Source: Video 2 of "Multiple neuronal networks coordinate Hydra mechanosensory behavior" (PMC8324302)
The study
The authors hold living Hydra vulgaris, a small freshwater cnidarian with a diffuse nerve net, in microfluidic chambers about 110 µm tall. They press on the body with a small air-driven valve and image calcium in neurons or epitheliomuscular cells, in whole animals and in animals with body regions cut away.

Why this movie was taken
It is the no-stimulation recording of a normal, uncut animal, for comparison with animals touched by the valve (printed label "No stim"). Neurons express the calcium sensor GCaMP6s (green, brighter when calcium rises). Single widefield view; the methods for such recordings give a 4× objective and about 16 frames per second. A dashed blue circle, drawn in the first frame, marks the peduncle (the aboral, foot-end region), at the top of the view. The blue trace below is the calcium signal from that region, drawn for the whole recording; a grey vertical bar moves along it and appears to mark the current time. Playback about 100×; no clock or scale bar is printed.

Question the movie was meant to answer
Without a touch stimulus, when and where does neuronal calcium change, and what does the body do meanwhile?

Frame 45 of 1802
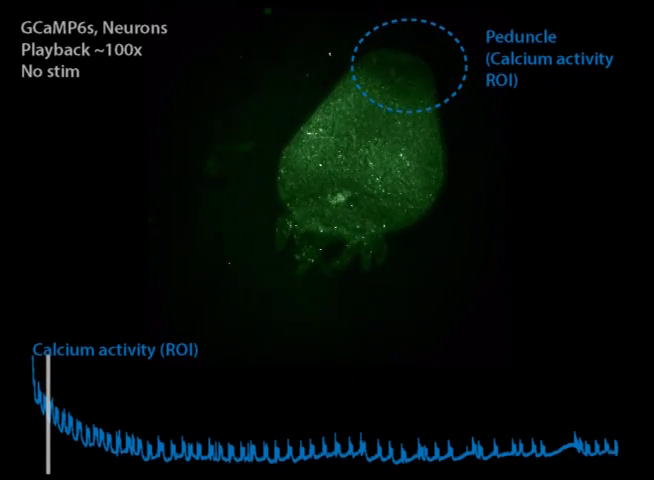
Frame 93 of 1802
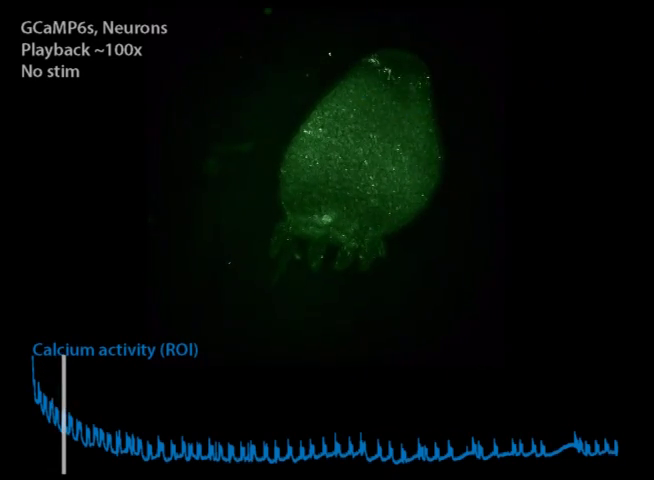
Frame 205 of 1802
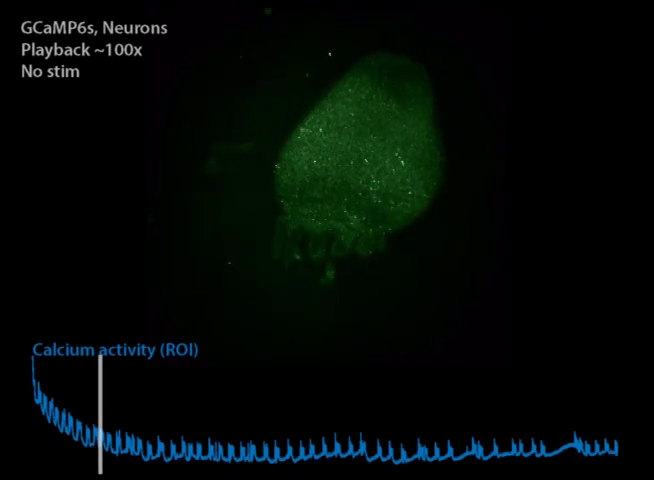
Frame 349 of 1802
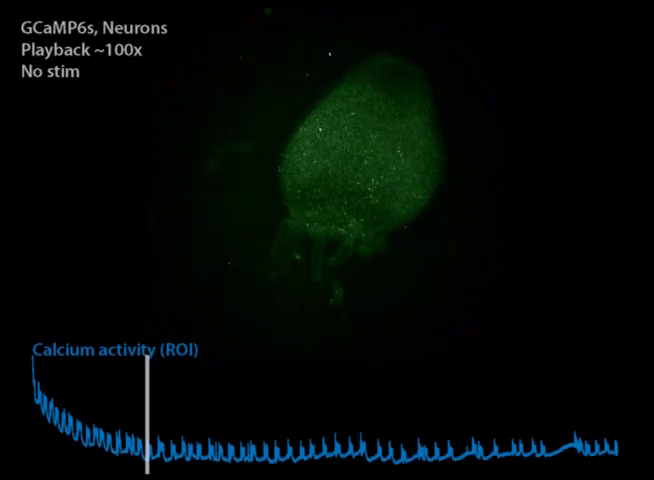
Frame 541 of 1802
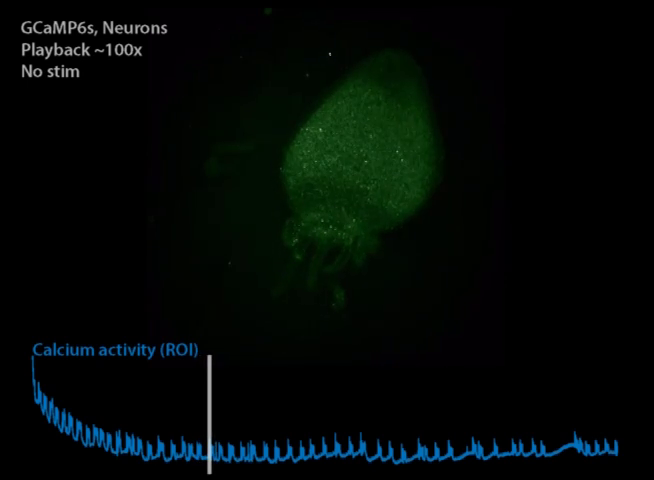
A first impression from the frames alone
Column and oral neurons peak seconds after the peduncle, too late for simple conduction. Seen: at frame 309 the peduncle arc is bright while the column and head look ordinary. Notes record that about four frames later the arc is fading while scattered column and oral neurons flash, with little change in body length. Other bursts match: at frame 155 oral neurons and a short row of column neurons beside the peduncle are bright with the arc dark, and several later bursts show oral neurons brightest 4-8 frames after the arc lights. Known: contraction pulses conduct along a Hydra far faster than the roughly 12 s this gap implies at about 3 s per frame. Inference: one travelling pulse cannot explain the delay. Body neurons may join only the later pulses of a burst, respond to the contraction itself, or belong to a network recruited afterwards.

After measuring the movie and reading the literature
Foot neurons lead, body neurons brighten seconds later
In one undisturbed Hydra, neurons near the foot reach peak brightness before neurons of the body and mouth end in most contraction bursts, a lag that is real but too coarsely sampled to time, and that fits a published foot-first start of bursts plus slow build-up of the calcium signal.

What cannot be settled comes first: the movie as available gives one frame every 13-14 s, pulses within a burst are seconds apart, and neither full-rate traces of this recording nor a calcium-insensitive label in this animal could be examined. Onset order and mechanism are inferred.

The observation stands. In each spontaneous contraction burst an arc of peduncle neurons lights up near the foot. Between frames 309 and 313 that arc fades while column spots triple and oral spots more than double, with 32 of 52 column spots doubling against at most 10 in any other frame examined. Frame 313 is the extreme of a pattern: in 27 bursts before frame 700 the column peaks after the arc in 19 and the oral region in 23, by a symmetric count. Diffuse background, the motion control, does so in 7. In later, dimmer bursts the background lags as well, so those add little.

The inference is weaker. A late peak need not mean a late start. Column and oral signals outlast the arc, keeping 77% and 123% of their excess one step after its last bright sample, against 7% for the arc. In the source paper's full-rate averages, all three CB neurons shown outside the peduncle jump with the peduncle's onset, weakly, and then build to a broad maximum 14-25 s later by eye. That partly meets the reader's own refuting condition. The reader's option that body neurons join later pulses survives, and is in print: PMC8144215 shows the foot circuit firing alone on the first pulse, with the body circuit joining afterwards.

Simulations do not choose cleanly. Identical firing with slow decay predicts too much same-sample correlation; missing only the first pulse also does; gradual recruitment fits, but so does a fixed delay. I put recruitment plus accumulation at about 60%.

Repeats are mixed. The column peaks late in 10 of 13 headless bursts, so the head is not needed, and in 26 of 47 in a stimulated whole animal, but in only 15 of 45 in the bisected animal. There the oral region is already up at the first arc sample in 42 of 45 bursts, against a general delay. Video 18 does not resolve it.

What remains is narrow: in this one animal oral neurons still gain signal after the peduncle is dark. One MR neuron in Fig 4-supplement 2 has a similar late peak, but the authors report MR neurons as not tied to spontaneous contractions. Their deposited single-neuron traces could decide it.

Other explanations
1. Identical firing, slow indicator signal only (about 20%). For: slow column decay, simultaneous jumps in 3 of 3 neurons. Against: simulated lag 0/+1 is 0.50-0.74/0.40-0.66, lag 0 too high at every decay tried (8, 14, 25 s); column is up at the first arc sample in only 15 of 27 bursts.
2. True delay or separate network recruited after the burst, such as mechanically responsive (MR) neurons (about 15%). For: fixed delay fits; oral excess at 123% after the arc darkens; one MR neuron has a late spontaneous peak in Fig 4-supp 2d. Against: authors report MR neurons inactive with spontaneous contractions; 3 of 3 distant CB neurons jump at onset; V6 oral is up at once in 42 of 45.
3. Mechanical feedback from contraction (about 3%). Not tested here.
4. Motion, packing or focus (about 2% for the early bursts). Against: background follows the arc in 7 of 27 early bursts, spots in 19 and 23; source GFP control shows little peduncle or whole-frame change during valve presses (Fig 2-supp 3), though the GFP animal's length was also nearly flat and spontaneous bursts are not shown. For: late-burst background lags too (18 of 27).
5. Coarse sampling: cannot give a consistently signed lag, but makes the 12 s figure unreliable.

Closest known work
PMC8144215 (opened) is nearest: foot circuit alone fires on the first pulse of a burst, body circuit mostly silent, then synchronous. Same: foot first, body later. Differs: a one-pulse lead rather than a lag in peak of about one 14 s step; also some neck neurons fired early under blue light. Left as new: only the size of the peak lag in this movie, which sampling does not resolve.
PMC8324302 (source, opened): same preparation; onset-aligned averages show jump plus late hump.
PMC7452734 (opened by search terms) and PMC10542483 (opened by search terms): no regional lag in passages seen.
PMC3882753 (abstract only): innexin-2 nerve cells of the lower column and spontaneous contraction.
Szymanski and Yuste 2019: not opened, known from the source's citation.

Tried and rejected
Motion as cause of the early bursts: rejected; not excluded for late bursts. Skipping only the first pulse: does not fit. Slow decay alone: fits worse than ramp or delay. Intermediate frames: not available. Blue trace for finer timing: peduncle only, 0.33 pixel per frame. Video 18: broad, unresolved. Head needed for column lag: no in V8, 10 of 13 bursts. My first per-burst counts used an asymmetric window that favoured late peaks; replaced by a symmetric one. My earlier 15-20 s reading of the Fig 4d hump is widened to 14-25 s.

